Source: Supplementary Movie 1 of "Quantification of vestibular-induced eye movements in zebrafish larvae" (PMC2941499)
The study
The authors built a rotating platform carrying a microscope and camera, and use it to film the eyes of 3-5 day old zebrafish larvae, testing how stimulus, age, genotype and inner-ear organs affect any response.

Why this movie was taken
It is the example recording for the basic test. One wild-type larva, 5 days post fertilization, is held in agarose with the agarose removed around the head so the eyes are free. It is mounted head down and rotated about an earth horizontal axis, ±45° sinusoidally at 0.25 Hz (4 s per cycle). Camera and larva turn together, so the rotation itself is not seen. Single panel, infrared trans-illumination (about 820 nm) in the dark, no fluorescent marker; the paper does not explain the purple tint. The methods give about 7.8 frames per second, one-minute recordings, the motor starting about 10 s in, and the LED switched off for 100 ms once per cycle as a timing mark (dark frame). The file contains many repeated frames. No clock or scale bar.

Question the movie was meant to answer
Without visual cues, do the position or outline of the two eyes change during the recording, and if so, how and with what timing?

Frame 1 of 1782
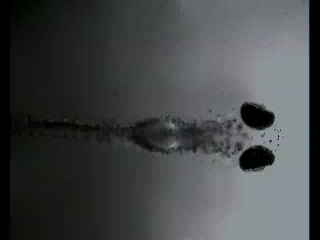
This larva's balance reflex links its inner ears to its eye muscles. In each ear, behind the eye, otoliths load the hair cells. When the head tilts relative to gravity, the otoliths shift and deflect the hair bundles, and signals pass through the vestibular ganglion and hindbrain nuclei to the ocular motoneurons, which contract one muscle of a pair and relax its antagonist. Other work shows that at this age the utricle carries most of this gravity sense, because the semicircular canals are still too small to contribute much.

With the larva head down, the rotation should swing gravity from one side of the head to the other. In the infrared dark, optokinetic drive is essentially removed, so eye movements locked to the 4 s cycle would point to a vestibular source.

The animal lies straight, with scattered melanophores marking the head. Melanin in the retinal pigment epithelium makes both eyes opaque, so their outlines can be tracked, although the ears' otoliths are not clearly resolved. Both eyes angle their front ends toward the midline, one more steeply than the other. The motor should still be off, so this is probably a resting posture, but a single frame cannot show whether the eyes are still.

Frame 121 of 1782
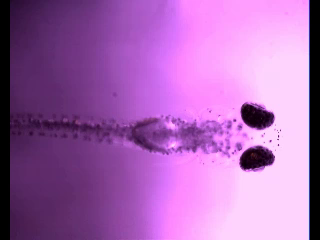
The oculomotor system is holding a steady resting posture: both eyes keep the same tilt and outline, including the steeper angle of one eye, against unmoved melanophores on the head. This supports the resting-posture reading. If the recording follows the described protocol, the motor is still off, so the otoliths should be loading the hair cells with a constant head-down pull. Tonic motoneuron firing probably holds each opposing muscle pair in balance, giving a baseline for later comparison. Brief saccades between the sampled moments cannot be excluded.

What changes is the lighting, and the glints on the eyes and along the trunk, probably from reflective iridophores, vary with it rather than showing a pigment response. The tint appears only late in this interval, so my earlier assumption of infrared darkness from the first frame may be wrong: visible light may have been present at the start. The eyes show no lasting shift after the switch.

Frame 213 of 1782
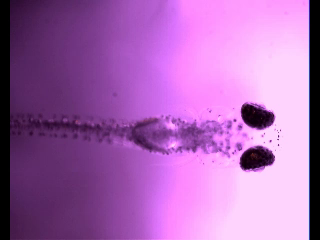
The oculomotor system is still holding its resting posture, with no visible change in the angle or outline of either eye against the head melanophores. If the file spans the described one minute, this interval lasts about 3 s and ends near 7 s, before the motor is due to start, so the otoliths should still be under a constant gravity load.

The steadiness now extends past the lighting switch, with illumination stable. In other work, larvae make spontaneous saccades every several seconds, and in darkness eyes held off-centre drift back as the hindbrain's eye-position integrator leaks. Neither appears here, so the unequal eye angles are probably close to this fish's equilibrium, set by balanced muscle tone, or partly reflect a slightly tilted mounting. A saccade that moved and held the eyes would have shown; a brief movement and return could be missed. The trunk also stays still, so no swimming effort is confounding the baseline.

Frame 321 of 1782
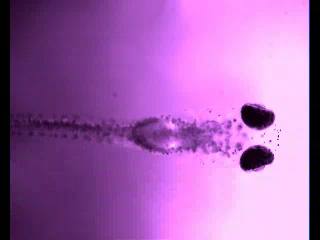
The oculomotor system leaves its resting posture: soon after 7 s on the one-minute estimate the eyes begin to roll in opposite directions. One eye turns its lens-bearing outer face toward the camera, exposing a pale rim, while the other loses the lens bulge at its outer edge and looks rounder. They hold near this extreme for about 2 s, and by the current frame the rim has shrunk and the other lens reappears. The head melanophores stay put, so the eyes are turning in their orbits.

One eye going up as its partner goes down is the pattern expected of a utricular tilt reflex. Probably the swinging gravity vector shears the otoliths sideways, and the vestibular nuclei drive elevator muscles in one eye and depressors in the other.

Early in the roll a separate, much faster movement appears: within about 0.1 s the exposed eye's front end jumps toward the midline and its partner's away, and most of this is lost in the next half second. This is probably a spontaneous horizontal saccade that the integrator does not hold, partly masked by the growing roll.

A near-dark frame, probably the first LED timing mark, falls just as the roll starts back. The motor may therefore have started before the nominal 10 s. One excursion fits a 4 s cycle but cannot establish locking.

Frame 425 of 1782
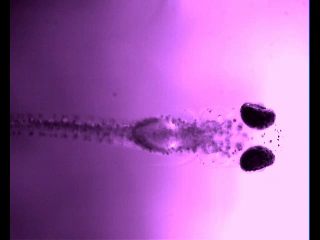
The vestibulo-ocular reflex now drives the eyes both ways. First the eye whose lens-bearing face had been turned away shows its pale rim and lens to the camera, while its partner hides its rim. About 2 s later on the one-minute estimate they swap, returning near the first excursion's posture. This reversal and spacing fit the 4 s cycle and favour a vestibular drive over a lone saccade, though about one and a half cycles are still few.

As gravity swings to the other side, the otoliths probably shear the opposite way and excite hair cells of opposite polarity. The vestibular nuclei would then exchange elevator and depressor drive between the eyes, partly stabilizing gaze.

The front ends also swing together, one toward the midline as the other moves away, and then return. Unlike the earlier jump, this turn is smooth and follows the roll over about a second each way, so horizontal rectus muscles are probably recruited along with the roll, although the changing outline adds to it. The head melanophores and trunk stay still, ruling out swimming as the cause.

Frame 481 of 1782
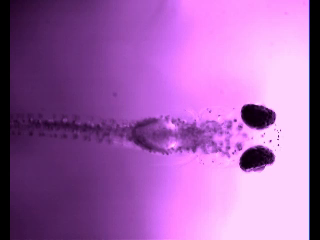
The vestibulo-ocular reflex completes another swing. The eye that was showing its pale rim and lens rolls until the rim disappears, while its partner brings its own rim and lens into view. This takes under 2 s on the one-minute estimate, about half a 4 s cycle. Near the start, while the eyes hold the first posture, the light dims sharply, as expected of the LED timing mark. This supports a running motor, but phase locking needs a similar posture at later marks.

Most of the roll comes early, then the eyes nearly hold, consistent with elevator and depressor drive exchanging as gravity crosses the otoliths' neutral direction.

The horizontal turn lags. After the roll is largely over, the first eye's front end moves abruptly away from the midline as its partner's moves slightly toward it. My earlier note treated this turn as part of the reflex swing, but it may be a small conjugate saccade by the horizontal recti superimposed on the otolith-driven roll.

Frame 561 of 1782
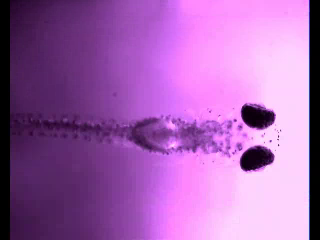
The vestibulo-ocular reflex exchanges its drive between the eyes once more and then starts back. The eye that was showing its pale rim and lens holds that posture briefly, then rolls its outer face away while its partner rolls its own into view. Most of this exchange takes about 1 s on the one-minute estimate. The eyes stay near the new extreme for roughly another second, and by the current frame the partner's rim is shrinking as the first eye's edge begins to reappear.

The partner has now reached this posture three times, with the latest two about 4 s apart. That repetition strengthens the case for rhythmic otolith drive over spontaneous eye movements. The pauses probably reflect gravity's sideways pull on the otoliths changing slowly near each turning point, with elevator and depressor activity following.

The front ends show no clear step like the earlier abrupt turn, which supports treating that turn as a separate saccade rather than an obligatory part of each roll.

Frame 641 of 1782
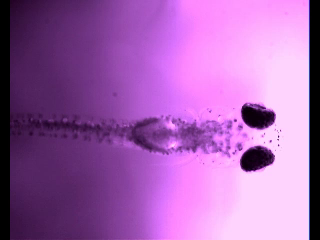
The vestibulo-ocular reflex carries both eyes through another full back-and-forth. Over roughly the first second on the one-minute estimate, the eye that was just reappearing rolls its lens-bearing face toward the camera while its partner's pale rim disappears. The eyes stay near this extreme for most of another second, then exchange postures within about a second, leaving the partner's rim exposed again.

The first eye reaches this posture about 4 s after it last did, so both extremes now repeat at the expected cycle length. The roll shows no obvious weakening, consistent with otolith hair cells being driven afresh as gravity swings across the head. Elevator and depressor motoneurons are probably trading activity each half cycle. Without a visible timing mark here, though, the phase relative to the platform remains unmeasured.

The eyes' front ends again show no abrupt lasting turn, further suggesting that the earlier horizontal step was a separate saccade. The head and trunk stay still, so body movement does not explain the roll.

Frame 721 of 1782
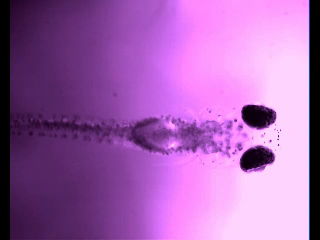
The vestibulo-ocular reflex makes another half-cycle reversal, now with a horizontal turn. For almost a second on the one-minute estimate, the partner holds its exposed rim and lens. The rim then narrows, and over a little more than a second the partner's outer face rolls away while the first eye's rim and lens come into view and stay there. The first eye last reached this extreme about 4 s earlier, again matching otolith drive at the cycle length.

Late in the roll, the partner's front end moves away from the midline as the first eye's moves toward it. Both then hold the new angle for the remaining half second, probably through a pulse and then sustained drive to the horizontal recti. The earlier abrupt turn had the same direction, during the same kind of roll, so my reading of a separate saccade now looks less secure: the turn could be a saccade triggered at this phase, or a variable horizontal part of the reflex. Some of the apparent angle change may come from the roll itself.

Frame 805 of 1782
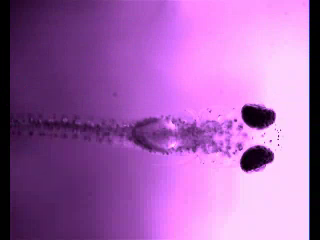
The vestibulo-ocular reflex hands its drive back to the partner eye and then starts to release it. The first eye keeps its rim and lens exposed for about half a second on the one-minute estimate, then rolls its outer face away over roughly the next second as the partner's rim and lens come into view. Both hold for about another second. By the current frame the partner's rim is narrowing and the first eye's lens edge is reappearing. The partner last reached this extreme about 4 s earlier, so the roll persists cycle after cycle without obvious weakening, as expected if gravity reloads utricular hair cells on each swing.

The horizontal turn from the last interval is not undone by this opposite roll. The first eye's front end stays angled toward the midline, slightly more steeply, with no clear step back. This weakens the idea that the turn was only apparent or strictly tied to roll phase, and again favours a saccade, probably held by the eye-position integrator.

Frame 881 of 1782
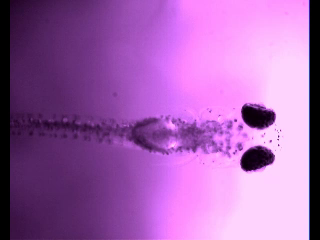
The vestibulo-ocular reflex completes another swing toward the first eye and then hands its drive back. Over a bit less than a second on the one-minute estimate, the first eye's rim and lens roll into view as the partner's rim disappears. They stay there for roughly another second, then the partner's rim re-emerges while the first eye's is lost. The first eye again reaches this extreme about 4 s after the last time, so elevator and depressor motoneurons still appear to follow each gravity swing without obvious fatigue.

The horizontal angle also changes. During the roll, the first eye's front end moves away from the midline and the partner's toward it, undoing the earlier turn. Both eyes turn progressively over about a second, without the abrupt step seen when that turn was made, so integrator leak or a horizontal pull linked to the roll is more likely than a return saccade. The same roll previously came with the opposite turn, so the horizontal part is not fixed to roll direction, and the changing view of the rim exaggerates the angle.

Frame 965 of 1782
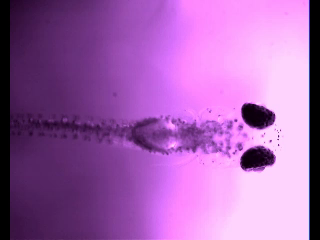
The vestibulo-ocular reflex swings the eyes back toward the first eye's extreme. For almost a second on the one-minute estimate, the partner keeps its rim and lens exposed. It then rolls its outer face away over about a second as the first eye's rim and lens emerge, and this posture holds to the current frame. Elevator and depressor motoneurons probably exchange activity as gravity crosses the otoliths' neutral direction.

A probable LED timing mark falls while the partner is still exposed, just before the exchange. This is the sixth mark; they have come about every 4 s, each with the same eye exposed and the exchange about to begin. That makes phase locking to the platform convincing, although the platform's angle at the mark is unknown.

During the roll, the first eye's front end again moves smoothly away from the midline and the partner's toward it. The match to the last such roll supports a variable horizontal component linked to the roll, although part may be changing outline.

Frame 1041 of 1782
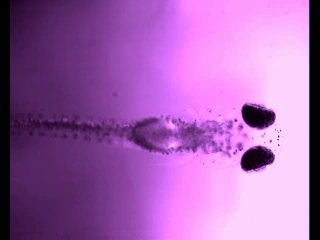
The vestibulo-ocular reflex reverses again, driving the eyes to the partner's extreme and then beginning to release them. The first eye rolls its rim and lens out of view over a little more than a second on the one-minute estimate, while the partner's rim and lens emerge. The eyes then nearly hold for most of another second, and by the current frame the first eye's rim is just reappearing. The partner last reached this posture about 4 s earlier, so otolith drive probably still sets the rhythm, with no obvious adaptation.

During the roll, the first eye's front end turns modestly back toward the midline, with at most a slight opposite turn by its partner. Because this undoes the previous turn smoothly, alongside the roll and without a visible step, it favours a variable phase-linked horizontal component over a saccade in this cycle. The rolling eye's changing outline may still account for part of it. The head and trunk stay still.

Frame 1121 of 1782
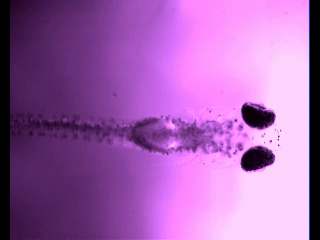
The vestibulo-ocular reflex swings the eyes to the first eye's extreme and back within this interval. Over about a second on the one-minute estimate, the first eye's rim and lens roll fully into view while the partner's rim disappears. The eyes nearly hold for most of another second, then exchange, leaving the partner's rim exposed again. Each eye regains its extreme about 4 s after the last time, so otolith drive still appears to reload elevators and depressors every cycle.

The horizontal turn comes early this time. Within about half a second, the first eye's front end swings away from the midline and the partner's toward it, while the partner's rim is still visible. A changing outline therefore cannot explain it easily, and the speed suggests a quick burst to the horizontal recti. The first eye's front end then returns gradually, mostly during the reverse roll, perhaps through integrator leak or phase-linked drive. The last two rolls toward this extreme brought the same turn, so a fast movement triggered near this phase could reconcile my two earlier readings.

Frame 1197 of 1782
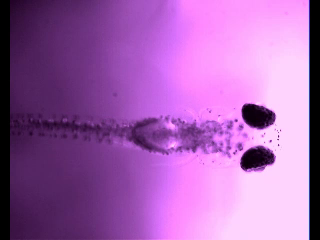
The vestibulo-ocular reflex drives another half-cycle reversal. For almost a second on the one-minute estimate, the partner keeps its rim and lens exposed. Over roughly the next second it rolls its outer face away while the first eye's rim and lens emerge, and the eyes then nearly hold to the current frame. The first eye last reached this extreme about 4 s ago, so otolith drive probably still exchanges elevator and depressor activity on schedule.

Another probable LED mark, a dark band crossing part of one image, falls as the exchange begins, about 4 s or one cycle after the last. The marks keep falling at the same part of the roll cycle, which strengthens the case for locking to the platform, although its angle at the mark is not shown.

Late in the roll, the first eye's front edge blurs and both eyes make a small quick turn of about 5°, the partner's front end away from the midline and the first eye's toward it, which soon fades. It is probably a small saccade. Its direction is opposite to the fast turn in the last such roll, but matches two earlier abrupt turns at this stage, so a fast horizontal movement may be favoured near this phase without occurring on every cycle.

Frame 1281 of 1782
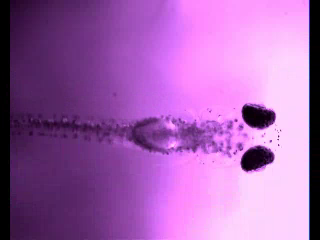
The vestibulo-ocular reflex returns the eyes to the partner's extreme and then starts to release them. The first eye's rim shrinks over about a second on the one-minute estimate and is lost soon after, as the partner's rim emerges. The eyes nearly hold for about another second, and by the current frame a sliver of the first eye's rim is reappearing while the partner's narrows slightly. The partner last reached this posture about 4 s ago, so utricular drive probably still trades elevator and depressor activity each half cycle, without obvious adaptation. Another probable LED mark falls near the end, with the partner still exposed.

During the roll, the first eye's front end turns about 8° toward the midline as its partner's turns about 6° away, and both stay so to the current frame. The turn is smooth and spread over more than a second, so a saccade fits poorly; a horizontal pull linked to the roll is more likely, with the changing outline contributing. The head and trunk stay still.

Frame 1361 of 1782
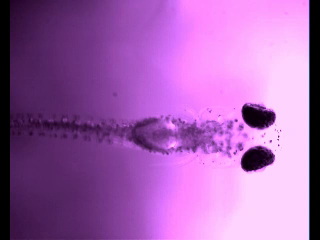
The vestibulo-ocular reflex swings the eyes to the first eye's extreme and nearly all the way back. Over about half a second to a second on the one-minute estimate, the first eye's rim and lens roll fully into view as the partner's rim disappears. The eyes nearly hold for about another second, then the partner's rim re-emerges while the first eye's fades. The first eye again reaches this extreme about 4 s after the last time. After about nine cycles without obvious weakening, the otolith afferents and their elevator and depressor motoneurons probably show little fatigue.

As the first eye rolls outward, its front end moves away from the midline and its partner's toward it; much of this reverses with the return roll. Both eyes thus undo the last interval's turn smoothly, making a held saccade less likely. A variable phase-linked pull by the horizontal recti fits better, though the changing outline exaggerates it.

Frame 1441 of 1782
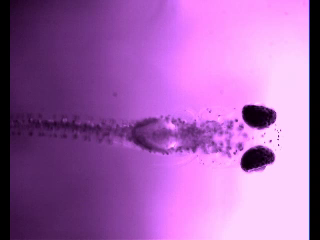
The vestibulo-ocular reflex swings back to the first eye's extreme, and a fast horizontal movement rides on top of it. For almost a second on the one-minute estimate the partner keeps its rim exposed. Over roughly the next second that rim disappears as the first eye's rim and lens roll into view, about 4 s after the last time. Otolith drive to the elevators and depressors therefore still appears to keep pace.

Once the roll is nearly complete, both eyes' front edges blur together while the head melanophores stay sharp. The partner's front end then sits farther from the midline and the first eye's slightly closer. Such a quick conjugate turn, separate from the roll, is probably a saccade driven by a burst to the horizontal recti. My last note's smooth phase-linked pull cannot explain this step, although it may still account for slower turns. Other rolls toward this extreme brought the opposite turn, so roll direction does not fix the saccade's direction. Whether the integrator holds the new angle is not yet visible.

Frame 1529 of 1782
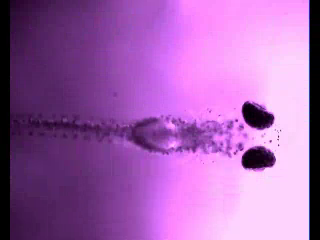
The vestibulo-ocular reflex hands drive back to the partner eye while the horizontal system makes another fast conjugate turn. Over about 1.5 s on the one-minute estimate, the first eye's rim disappears and the partner's emerges. They then nearly hold, and by the current frame the first eye's lens edge is reappearing, so gravity-driven elevator and depressor activity is probably starting to reverse.

The angle left by the last saccade survives most of this roll, suggesting that the eye-position integrator holds it. Then, within about 0.2 s, the partner's front end swings toward the midline and the first eye's away by nearly 20° each, the largest fast turn so far, which carries the eyes well past where the last saccade began. The partner's rim was already exposed, so changing outline cannot explain this. Both eyes keep the new angle for about a second, fitting a saccade to the opposite side held by the integrator rather than a simple return.

A probable LED mark falls while the partner is exposed, about one cycle after the last, further supporting roll locked to the platform.

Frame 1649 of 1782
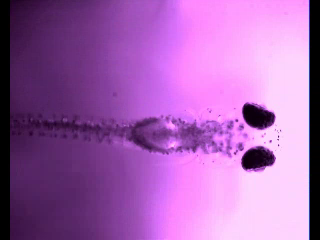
The vestibulo-ocular reflex completes another full back-and-forth. In about the first second on the one-minute estimate, the first eye's rim and lens roll fully into view as the partner's rim disappears, about 4 s after the last time. The eyes nearly hold, then exchange over about a second, so the partner's rim is broadly exposed. By the current frame that rim is narrowing again and the first eye's rim and lens are re-emerging. Otolith drive therefore still appears to reload elevators and depressors on every swing. A probable LED mark falls late, with the partner still exposed and the next exchange about to begin, as at the earlier marks.

The steep angle left by the last saccade changes little through the whole roll toward the first eye, more than 2 s after the saccade, so the integrator probably holds it well. During the reverse roll, the partner's front end turns away from the midline and the first eye's toward it, smoothly over about a second. In other work, eccentric positions in 5 day larvae drift back in darkness with average time constants of about 2 to 4 s (PMC5050213). Leak alone should begin at once, so a horizontal pull linked to the roll probably shapes this return. The head and trunk stay still.

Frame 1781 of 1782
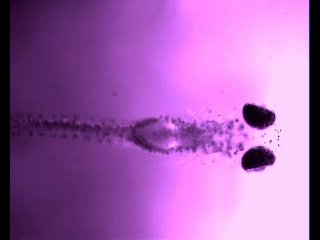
The vestibulo-ocular reflex is still running as the recording ends. The first eye's rim and lens roll fully into view within about a second on the one-minute estimate, the eyes exchange postures over the next second or so, and the partner's rim then stays exposed until the last exchange begins. By the current frame the first eye's rim and lens are back in view and the partner's rim has almost gone. A probable LED mark falls just before this exchange, with the partner exposed, as in every earlier cycle.

Early in the interval, late in the first roll, the partner's front end turns quickly away from the midline and the first eye's toward it, by about 7° each. This is probably another small saccade, in the same direction as several earlier abrupt turns at this stage of the roll.

Across the recording, several seconds of stillness give way to about 13 cycles of opposite roll, one every 4 s, without obvious weakening. This fits a tilt-driven vestibulo-ocular reflex that adapts little within a minute. The roll never stops on camera, so the movie does not show how it ends when tilt does, and it cannot by itself identify the utricle as the source.

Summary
Gravity loads the otoliths of this larva's ears. When the head tilts, otolith hair cells probably signal through vestibular nuclei to the ocular motoneurons, which trade elevator and depressor activity between the eyes. Thirteen LED marks, near frame 314 and then about every 120 file frames to frame 1754, fit one per 4 s cycle and a recording of about one minute. The eyes hold a resting posture until about 7 s (frame 213), unaffected by the lighting switch near 3 s. Just after frame 213 they begin to roll oppositely: one exposes its rim and lens as the other hides them. The roles swap every half cycle to the last frame, for about 13 cycles, without obvious weakening. Horizontal turns ride on the roll; some are smooth and follow it, others are abrupt and probably saccades. The head and trunk stay still throughout.

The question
Yes. Both eyes change outline by rolling in opposite directions, with a period of about 120 file frames, matching the platform's 4 s. Frame 481 shows one extreme; frames 881 and 1281 show the other eye's rim exposed; frames 1 and 121 show rest. The same eye is exposed at every mark during the roll, and the opposite extreme follows each mark by about 1.3 to 1.5 s in all twelve cycles that can be followed, so the response is locked to the stimulus. The absolute phase and gain remain unknown, because the platform's angle at each mark is not given and outline is only an indirect measure of eye angle. Darkness during the roll also rests on the methods. This movie cannot identify the responsible ear organ. In the companion movie, a cdh23 mutant in the dark shows no comparable rim exchange between LED marks. In mammalian hair cells cadherin-23 is associated with the tip links that gate transduction (PMC3080917), so this supports a hair-cell origin, though it is one fish.

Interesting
First, the abrupt horizontal turns are fast and conjugate, but not randomly timed. Five in one direction (near frames 465, 708, 1174, 1430 and 1658) all fall 0.7 to 1.2 s after a mark, as the eyes roll toward the same extreme, and each reverses a slower turn. They may be resetting fast phases rather than purely spontaneous saccades; I am moderately sure, since there are only five. Three in the other direction (near 243, 1050 and 1495) fall at different phases. Track horizontal angle at full frame rate in many fish, with and without rotation, and test whether fast turns cluster by phase.

Second, how long the new angle is held varies. The jump near frame 243 is mostly lost within half a second, while the angle reached near 1495 changes little for more than 2 s and then returns with the reverse roll. Integrator leak, roll-linked horizontal drive and changing outline could all contribute; I am unsure. Measure both eyes in three dimensions, so that roll and horizontal turn can be separated.

Third, the roll starts a little before the nominal 10 s and has not stopped at the last frame. The movie therefore shows how the reflex begins but not whether it outlasts the tilt. Record platform angle, and continue filming after the motor stops.

